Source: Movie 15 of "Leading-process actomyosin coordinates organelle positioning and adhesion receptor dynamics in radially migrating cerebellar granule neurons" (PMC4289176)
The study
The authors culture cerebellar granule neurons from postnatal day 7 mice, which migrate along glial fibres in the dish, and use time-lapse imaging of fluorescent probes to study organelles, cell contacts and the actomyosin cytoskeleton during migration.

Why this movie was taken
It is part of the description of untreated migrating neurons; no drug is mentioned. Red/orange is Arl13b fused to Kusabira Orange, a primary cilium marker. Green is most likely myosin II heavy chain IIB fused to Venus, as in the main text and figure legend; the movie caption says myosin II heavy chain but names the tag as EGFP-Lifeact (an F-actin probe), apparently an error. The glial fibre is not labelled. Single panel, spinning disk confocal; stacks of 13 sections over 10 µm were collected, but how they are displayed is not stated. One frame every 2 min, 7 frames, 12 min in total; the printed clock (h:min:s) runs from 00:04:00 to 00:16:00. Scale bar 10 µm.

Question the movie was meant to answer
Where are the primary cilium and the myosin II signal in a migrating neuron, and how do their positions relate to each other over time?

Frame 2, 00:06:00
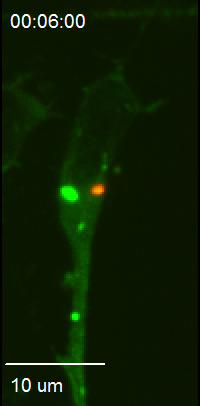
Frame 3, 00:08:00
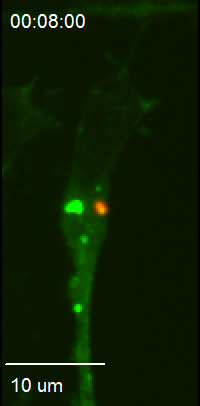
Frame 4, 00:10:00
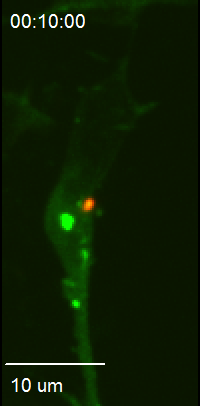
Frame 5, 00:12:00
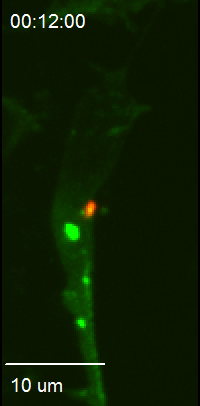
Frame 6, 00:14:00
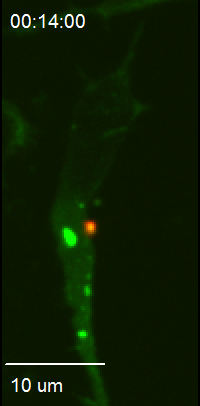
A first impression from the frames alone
Shaft myosin reverses direction between 00:10 and 00:12, while its gap to the base cluster keeps closing. Seen: the shaft punctum approaches the soma in shrinking steps (about 2, 1 and 0.4 µm), then moves away by about 2, 1 and 1 µm. A fainter punctum further down the process also moves somaward by about 2 µm from 00:04 to 00:08, so the early inward motion is not limited to one spot. The surface bulge beside the process stays nearly still during that phase, so the contents move relative to the membrane. The base-to-shaft gap falls from about 10 to 2.6 µm, with a pause at 00:12-00:14. The reversal falls within the cilium stall and just as the bowed soma front straightens. Established: myosin II-powered actin flow out along the proximal leading process has been reported in these neurons. Inference: the cell may switch from a contractile, inward-drawing phase to an outward-flow phase before the centriole advances, or a pressure-driven cytoplasmic surge may push the puncta outward.

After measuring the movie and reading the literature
Myosin spot in neuron's process reverses direction
In one crawling cerebellar neuron (1 of 1 filmed with this probe), a bright myosin spot in the leading process drifted about 3 µm back toward the cell body and then about 4 µm forward again, while the myosin spot behind it kept catching up.

The tests that would establish a cause cannot be run: there is one cell with myosin label, one reversal, and no drug, tracer or actin channel. What follows is one event.

A granule neuron moves its centriole and cilium into the leading process and then brings the soma after them. Actin powered by myosin II is described as flowing forward in that process. Here a myosin spot in the shaft first went backward and then forward.

The motion is real. The spot stepped -2.1, -0.8 and -0.5 µm toward the soma and then +1.9, +1.1 and +0.9 µm away, whichever adequate centroid window is used. The soma rear stayed within a few pixels, so stage drift is not the cause. Brightness and shape match the spot to itself across the turn. The gap to the base cluster closed from 10.2 to 2.6 µm, with the stated pause. Measured against the bulge on the process, however, the first outward step is only 0.8 µm; the rest is shared with the outline.

A single switch of the whole cell at 00:10 is not supported. The base cluster and the soma-front mass had turned outward at 00:06, and the cilium advanced while the shaft spot was still going inward. Between 00:06 and 00:10 the two sides approach each other and the process between them widens. That resembles a local contraction, and contraction centres at this site are described in granule cells. Against it, the green signal between the spots is not conserved, and relative to the bulge the soma-front mass stops advancing at the turn.

The main rival is that the spots ride on a shifting process. In the wider view of Figure 5G a distal node moves in and then out, and the process straightens. Bowing alone is too small to explain the step, but axial shifting of the process remains open, as does transport of vesicles or aggregates.

The source paper does not report the reversal. Its figure skips the 10-min frame and gives no myosin plot; its model draws actomyosin arrows in both directions without data. Three F-actin movies could not test it. The nearest result opened is in GnRH neurons, where leading-process microtubules reverse toward the nucleus in stalls while convergence with the soma continues. What is left as new is the same kind of behaviour seen in myosin, in one granule neuron, with the rear turning before the shaft.

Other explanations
1. Passive carriage by a process that slackens, shifts and re-tenses (about 33%). For: in Figure 5G a node about 30 µm ahead sits nearer the soma at 6:00-8:00 and further out at 12:00 (by eye, about 2.5 µm in, then about 6 µm out), and the process is bowed at 4:00-8:00 and straight at 12:00; the bulge shares over half of the first outward step. Against: bowing alone is too small. In the cropped field the arc exceeds the chord by only 0.13-0.20 µm in every frame. The bulge hardly moved in the inward phase, and the node may be a lamella changing shape, as swellings do in the F-actin movie.

2. Movement of the puncta as vesicles or overexpressed-protein aggregates, for example on microtubules (about 14%). Round, saturated spots fit. Shared outward movement of several elements speaks against fully independent transport. Not testable here.

3. Pressure-driven cytoplasmic surge (about 5%). Fits widening and outward phase, not the inward phase; no tracer.

4. Identity swap at 00:10-00:12 (about 3%). Disfavoured by a check.

5. In-plane stage drift: excluded as the cause. Movement in depth cannot be measured.

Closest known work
PMC4245908 (opened, passages read), nearest: in migrating GnRH neurons leading-process microtubules move forward during migration and backward toward the nucleus during stalls, while soma/microtubule convergence continues; forward translocation was seen in only 45% of control time-lapse frames. Same: shaft cytoskeleton switches direction while its gap to the soma side keeps closing. Differs: microtubules, GnRH neurons, inward movement tied to stalls.

PMC5331215 (opened, passages read): same neurons; forward actin and drebrin flow and contraction of the proximal drebrin domain; microtubule marks go retrograde (about 2.3 µm) after drebrin silencing or EB3M overexpression. Differs: no untreated reversal in the passages read, no myosin puncta.

PMC7490296 (review, opened, passages read): proximal myosin II contraction centre in granule cells (citing Jiang 2015, Umeshima 2019) and forward F-actin (citing Solecki 2009, He 2010). Those primary papers did not appear in searches and were not opened; any could contain a similar reversal.

PMC11790904 (opened, passages read): leading-process tension and rear contraction; related mechanics only.

Left as new: the reversal seen in myosin IIB, in one untreated granule neuron, with the rear elements turning 4 min before the shaft.

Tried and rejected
Debris registration on the left: peaks ambiguous although a synthetic +10 px shift was recovered, unused. An earlier debris registration is unreliable because the filtered halo of the process leaks in. Left neighbour as reference: itself moves 2-13 px per step. Rear-corner peak picking jumped between spikes. Row kymographs of F-actin movies 14, 13 and 2 gave no followable shaft feature; this does not count as absence, because no known moving shaft spot was available to validate them. Closed-pool compaction: not supported. Bowing as sole cause: too small.

